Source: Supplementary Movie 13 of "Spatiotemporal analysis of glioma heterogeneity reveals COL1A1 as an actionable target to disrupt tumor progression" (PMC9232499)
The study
The authors examine how glioma cells are arranged and move inside tumours and where tumour meets normal brain, and test what collagen 1A1 (COL1A1), an extracellular matrix protein, made by the tumour cells does in this.

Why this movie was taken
It is one of four explant movies (10 to 13) of tumours in which Col1a1 is knocked down; other movies show tumours without the knockdown. Mouse NPAshCOL1A1 glioma cells (NRAS-G12V with shRNAs against P53, Atrx and Col1a1) were implanted in the striatum of mT/mG mice. About 31 days later the brain was cut into 300 µm slices, kept alive in culture and filmed by confocal microscopy. Green is GFP in the tumour cells; red is membrane tdTomato, carried by all host cells, so it shows the normal brain tissue. Single panel, one imaging plane, one frame every 10 min for 220 cycles (about 36.5 h). No clock or scale bar is printed; the scale of this movie is not stated.

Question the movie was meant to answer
How do Col1a1-knockdown glioma cells move, individually and relative to one another, in tumour and neighbouring brain tissue?

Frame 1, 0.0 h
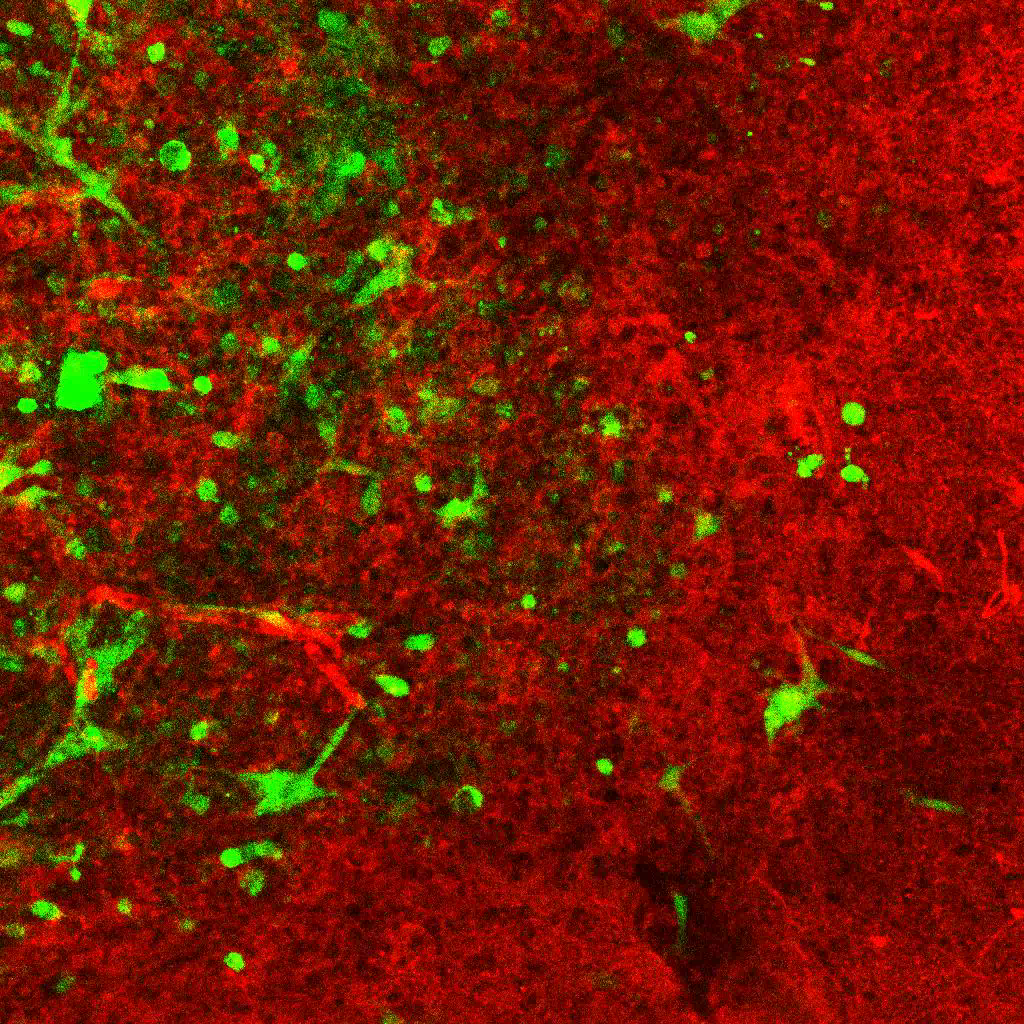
Glioma cells are infiltrating living striatum here, with no solid tumour edge: GFP-positive cells are crowded on one side of the field and thin out to isolated individuals in normal brain on the other. Host neuropil, marked by membrane tdTomato, persists between the tumour cells even where they are densest, so they are threading through tissue rather than replacing it. The bright, branching tdTomato tube on the tumour side is probably a blood vessel, and several glioma cells lie against it or reach toward it.

Glioma cells generally invade by extending a leading process, gripping matrix, vessels or axon tracts, and pulling the nucleus forward with actomyosin. In other gliomas, aligned cells with collagen-rich matrix can move as collective streams. Knocking down Col1a1 removes much of the tumour cells' own collagen, so the film tests whether they still move, and whether they move together.

At the start, the cells are mixed in form. Many are small and rounded; others are spindle-shaped or have long processes, including a few deep in the sparse region. I see no broad, aligned bundle, though some elongated cells form short strands. Rounded cells could be migrating, dividing or injured by slicing; only their later behaviour can tell.

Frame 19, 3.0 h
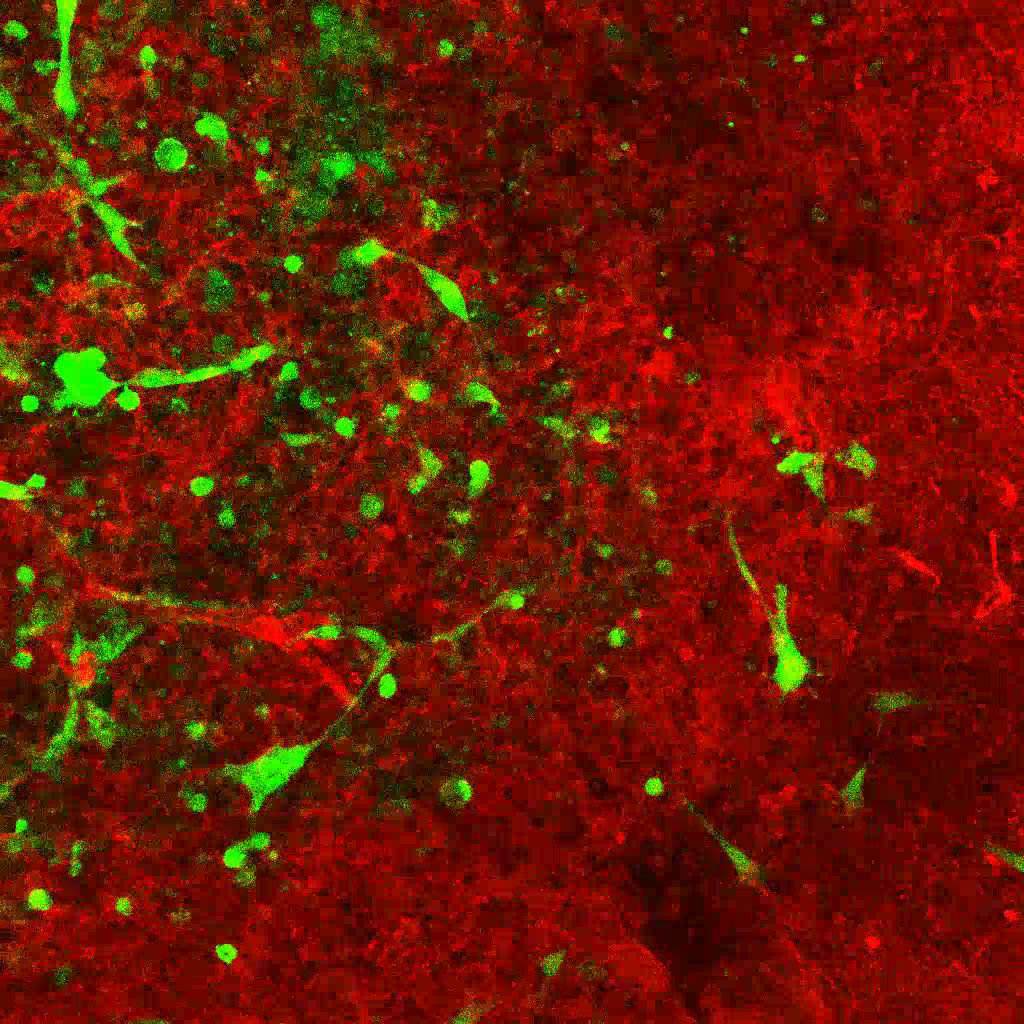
The glioma cells are moving actively but one by one, each on its own heading. The large cell below the vessel keeps its body almost in place while its leading process lengthens past the vessel's end, then hooks back toward it by 3 h. The body loses its brain-facing projection and tapers into that process but keeps short rear spikes, a partial polarization; probably the process is testing for adhesion before the nucleus follows. Nearby, a rounded cell travels away from the vessel and stretches into a spindle, so some rounded cells are viable and motile. Others have barely moved.

Beside the bright clump, one long outline forms from several bodies: by 1.3 h it takes in a rounded cell ahead of it, while a rounded body emerges from its side and slides back to the clump. In sparse brain, the large cell extends a process toward the tumour and releases a small spindle from its opposite side at about 1 h, which meets another cell and moves off. Neighbours are not sharing a direction, and contacts have not yet produced a stream. Losing tumour-made collagen has therefore not abolished motility, though this film alone cannot show whether it caused the disorder.

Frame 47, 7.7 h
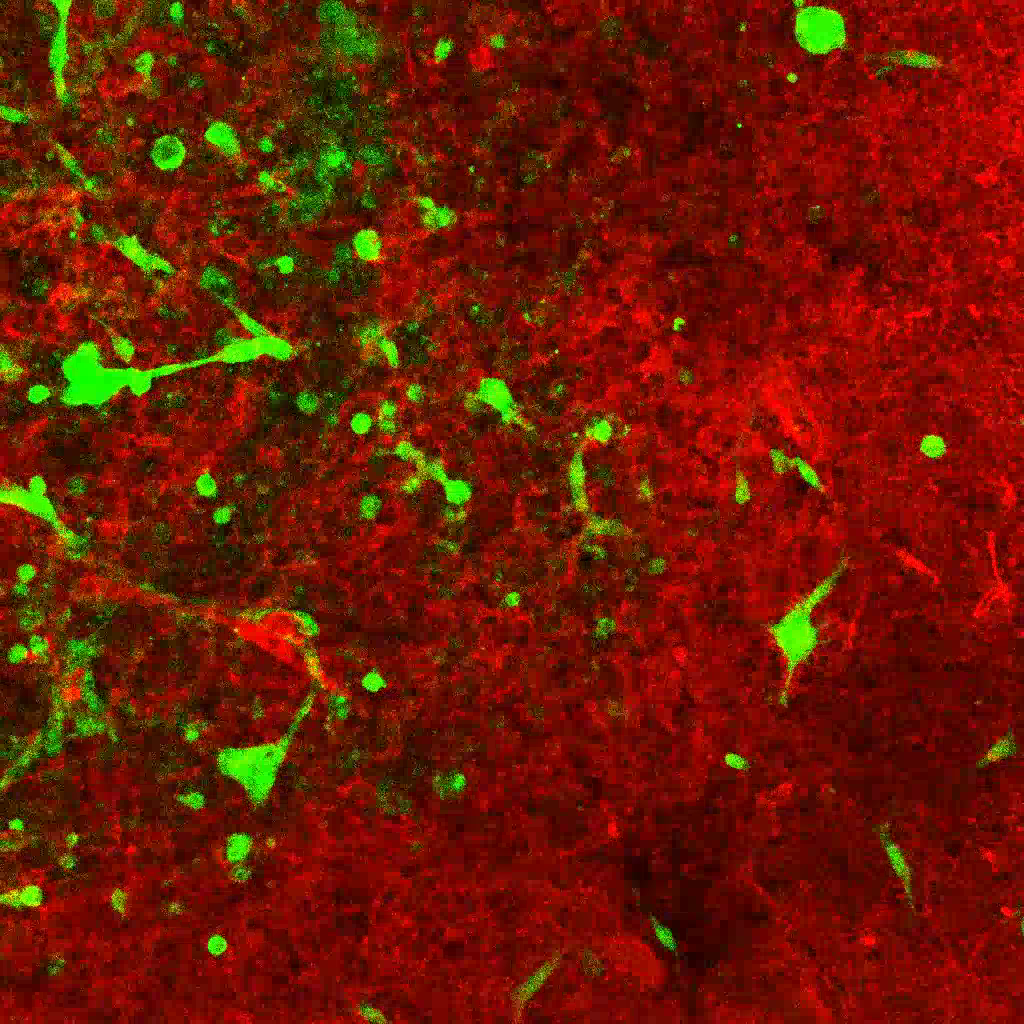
The glioma cells are moving in fits and starts, extending a process and only sometimes bringing the body along. Past the bright clump, a spindle cell holds out a long process for hours, then probably pulls its body to the process tip between 6.8 and 7.7 h, leaving behind a rounded neighbour it had touched. That fits actomyosin-driven advance of the nucleus.

The large cell below the vessel withdraws its side branch and broadens again. Its body has not followed, so the polarization I noted at 3 h was temporary. The large cell in sparse brain also retracts its processes, then extends new ones on another heading with little net travel.

The clump's elongated cell thins behind as its bulk shifts outward, and a newcomer meets its tip from a different angle, without forming a stream. The small group in normal brain disperses, while many rounded tumour-side cells stay put. A very large rounded cell also appears at the field edge; it could be mitotic, swollen or dying.

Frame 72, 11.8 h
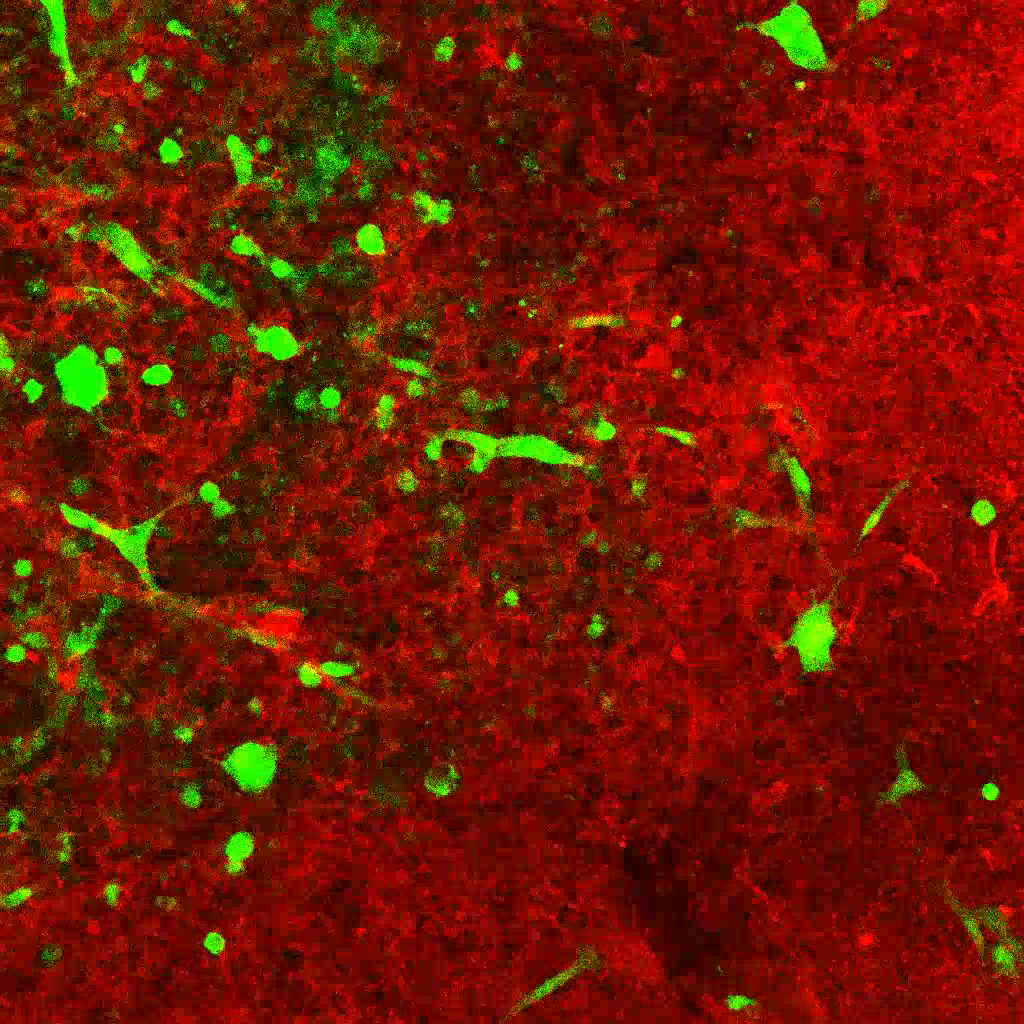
Contacts between these glioma cells form and break within hours, and each cell then goes its own way. The clump's elongated cell severs its tether between 8.3 and 9.0 h, leaving a small rounded piece or cell behind. It then joins the newcomer through a long process, loses that link by 10.5 h and rounds up. Probably adhesion to neighbours is too weak to outlast actomyosin pulling.

In mid-field, a compact cell sends out branches, meets a neighbour's process and becomes, alone or with that neighbour, one long body pointing toward sparse brain. Another cell advances to the vessel and braces a process along it. The large cell below does the reverse, dropping its vessel-directed process by 8.3 h and staying round without dividing.

In sparse brain, a small spindle separates from the large cell's process and moves away; it could be a second cell or a shed fragment. The giant edge cell re-spreads, arguing against death. A swollen, dim-centred tumour-side cell collapses between 11.5 and 11.8 h to about two-thirds of its diameter. It stays strongly GFP-positive, so its membrane has probably not ruptured; it may have emptied a large vacuole or fluid space rather than died, though early death is not excluded.

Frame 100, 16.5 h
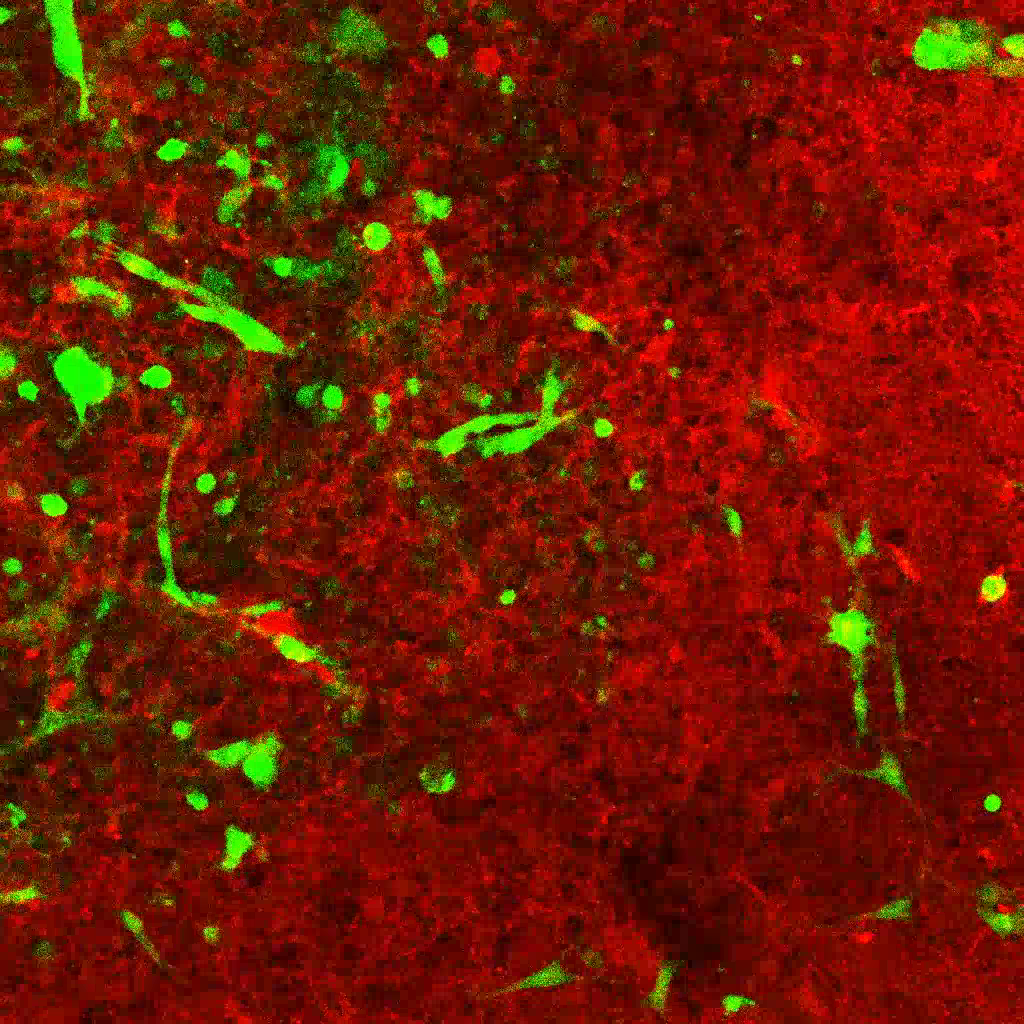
The glioma cells are now making some lasting pairs, which qualifies my 11.8 h claim that contacts break within hours. Near the clump, the rounded cell is reached by a neighbour's process by 12.7 h, then stretches until the two lie along one axis at 16.5 h. The mid-field body opens into two parallel spindles still joined at an end, so it was probably two cells. Contact may be guiding alignment locally, but no stream forms.

The branched cell at the vessel loses its side arm, leaving a rounded piece or cell, and thins into one long process with its foot on the vessel, while another cell lengthens along the wall; host vessels could thus supply grip that tumour collagen does not. In sparse brain, a rounded cell moves onto a branched tdTomato-bright strand from 12.5 h. The strand shortens as it arrives, losing its far limb by about 15 h, and a tdTomato rim then encloses the cell. A stable capillary should not change so fast, so this may be a collapsing capillary or a host cell, perhaps microglia or a pericyte, wrapping the glioma cell.

A very large cell at the field edge barely advances until about 13.3 h, then glides deeper into brain. The large sparse-brain cell moves little, extending a new process while a slender spindle leaves its side by 15.2 h.

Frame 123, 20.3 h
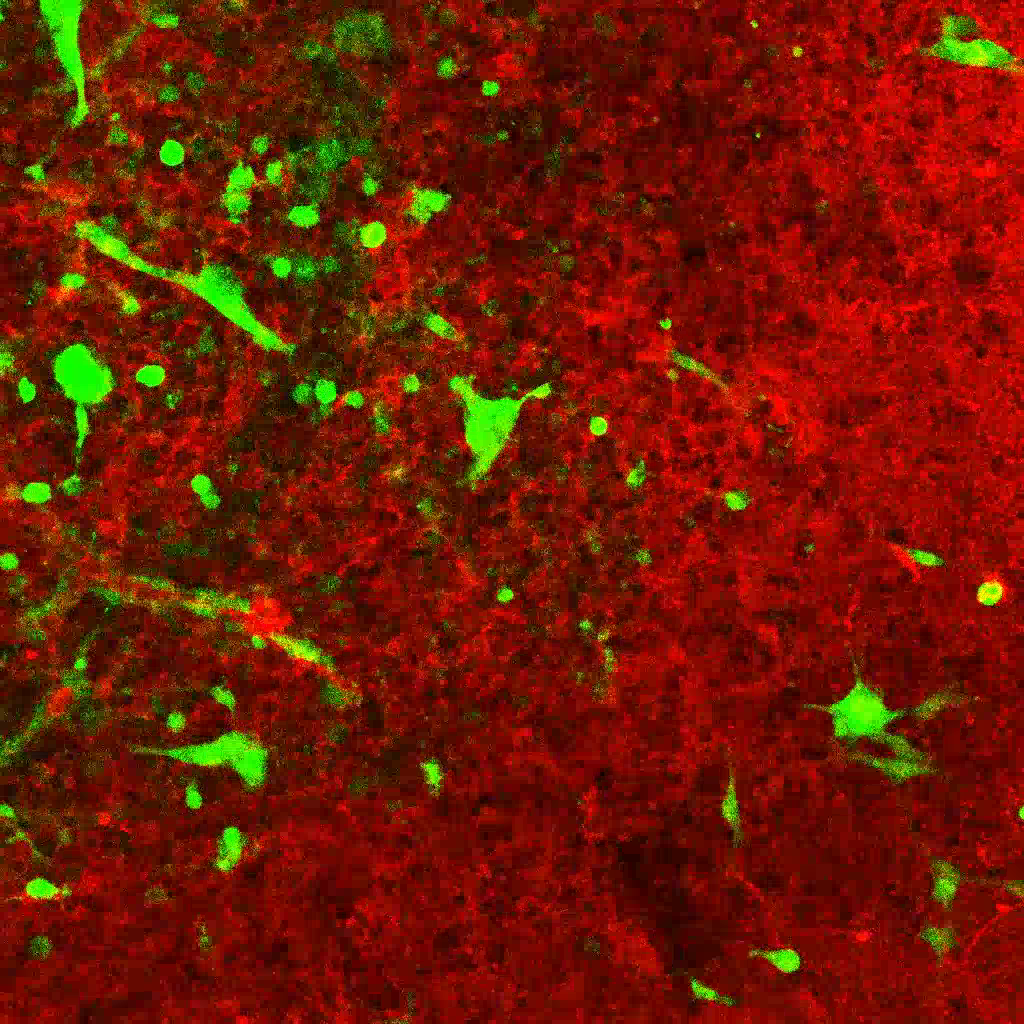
The glioma cells keep remodelling faster than they travel, and those that do advance still go singly. In mid-field, the two joined spindles close the gap between them by 17.8 h, contract into one body, and then send out three arms with little net movement. My view that they were two cells is therefore less secure: this could be one branched cell reabsorbing its arms, or two cells overlapping.

Beyond it, a spindle stretches, compacts and stretches again as it moves deeper into brain, which fits cycles of protrusion and actomyosin pulling. The large sparse-brain cell finally moves its body, roughly parallel to the tumour border, while its former neighbour detaches and settles on a tdTomato-bright strand, possibly a capillary.

The vessel cell withdraws its long free process by 19.0 h as GFP signal spreads along the wall, again suggesting grip on host vessels. From the bright clump, which had seemed inert, a thin beaded process grows out by 19.2 h; the bead may be a cell leaving along it. The aligned pair near the clump persists but recruits no stream, and many rounded cells remain still.

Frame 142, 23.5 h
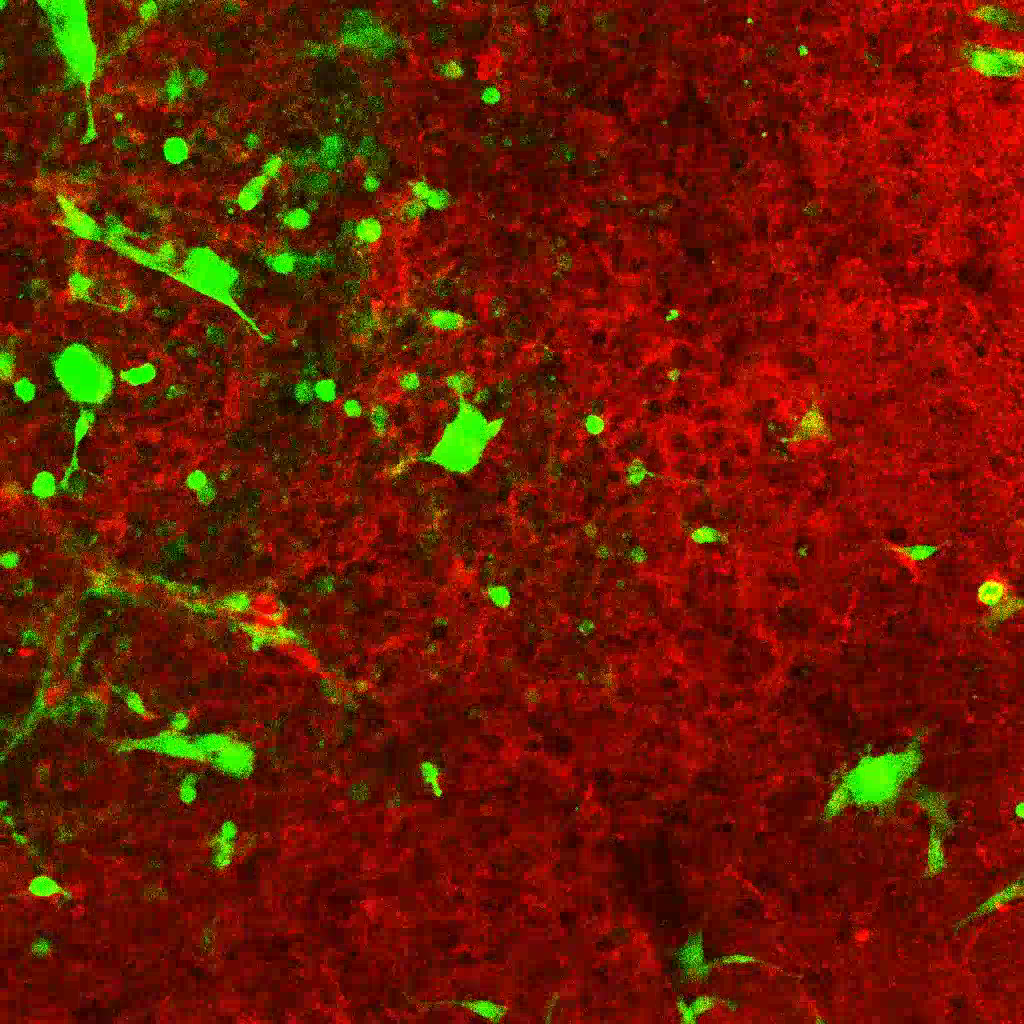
The moving glioma cells now reverse and reroute, so even sustained travel gives little common drift. In sparse brain, a compact cell stretches into a spindle and advances toward the tumour; by 22.0 h what is probably the same cell has rounded up, and it then heads back into brain on a different line, regaining less than half of the distance. A second small cell emerges and moves steadily toward the tumour until it meets a stationary round cell at 23.5 h. The large sparse-brain cell keeps moving along the border, shedding contact with its neighbour, while a spindle migrates roughly parallel to it. Two cells on similar headings, well apart, are not a stream.

The mid-field cell polarizes until about 22.0 h, then pulls in its arms and rounds up, probably by cortical contraction. In the aligned pair, a transient side arm touches nearby cells, then the bulk shifts back toward the tumour, leaving a thin process. The cells on tdTomato-bright strands scarcely move. One still sits within a tdTomato rim, so host structures hold these cells in place, whether as anchoring capillaries or as host cells wrapped around them.

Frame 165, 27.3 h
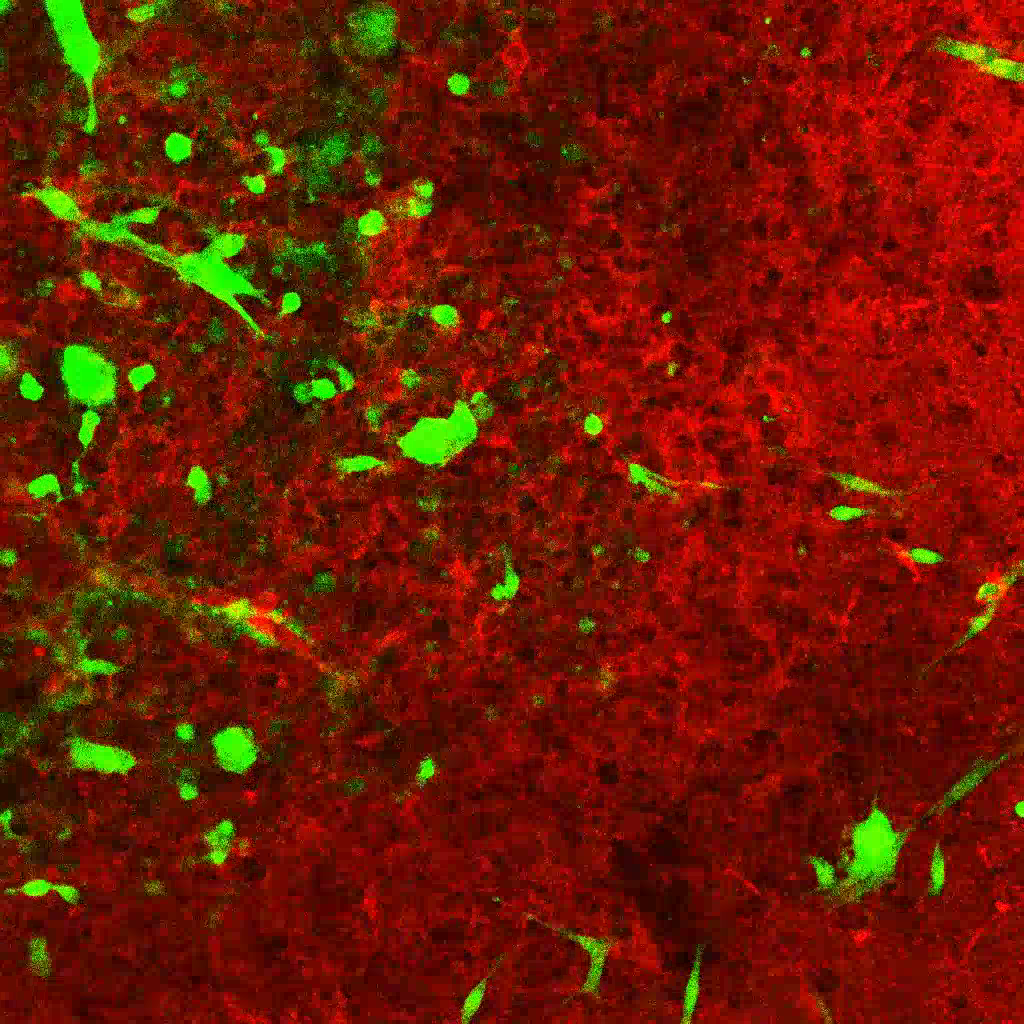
The glioma cells are sorting out who was one cell and who was two, while a few in normal brain line up locally. The large cell below the vessel thins at its middle and parts into two bodies by 26.8 h. It stays elongated until it splits, with no mitotic rounding beforehand, so these were probably two overlapping cells, though division is not excluded. Mid-field, the rounded cell re-extends an arm toward the tumour, which becomes a distinct spindle by 26.7 h and pulls clear at about 27.2 h, reviving my two-cell reading. The large sparse-brain cell likewise releases a small body from its tumour-facing side by 26.5 h, which stays beside it.

Elsewhere in sparse brain, a spindle turns along the border, compacts by 26.0 h, then moves deeper. A cell that had paused there elongates and converges on it, so the two lie side by side by 27.3 h, while another cell stretches along a similar axis. Shared tissue tracks could guide them, but this is a small group, not a broad stream. The cell that had met a stationary neighbour leaves, loops into brain and returns to it. The cell within the tdTomato rim stays put, but a second, dimmer cell arrives from deeper brain by 24 h and stretches past it along the same host structure, so that site holds one cell while another keeps moving.

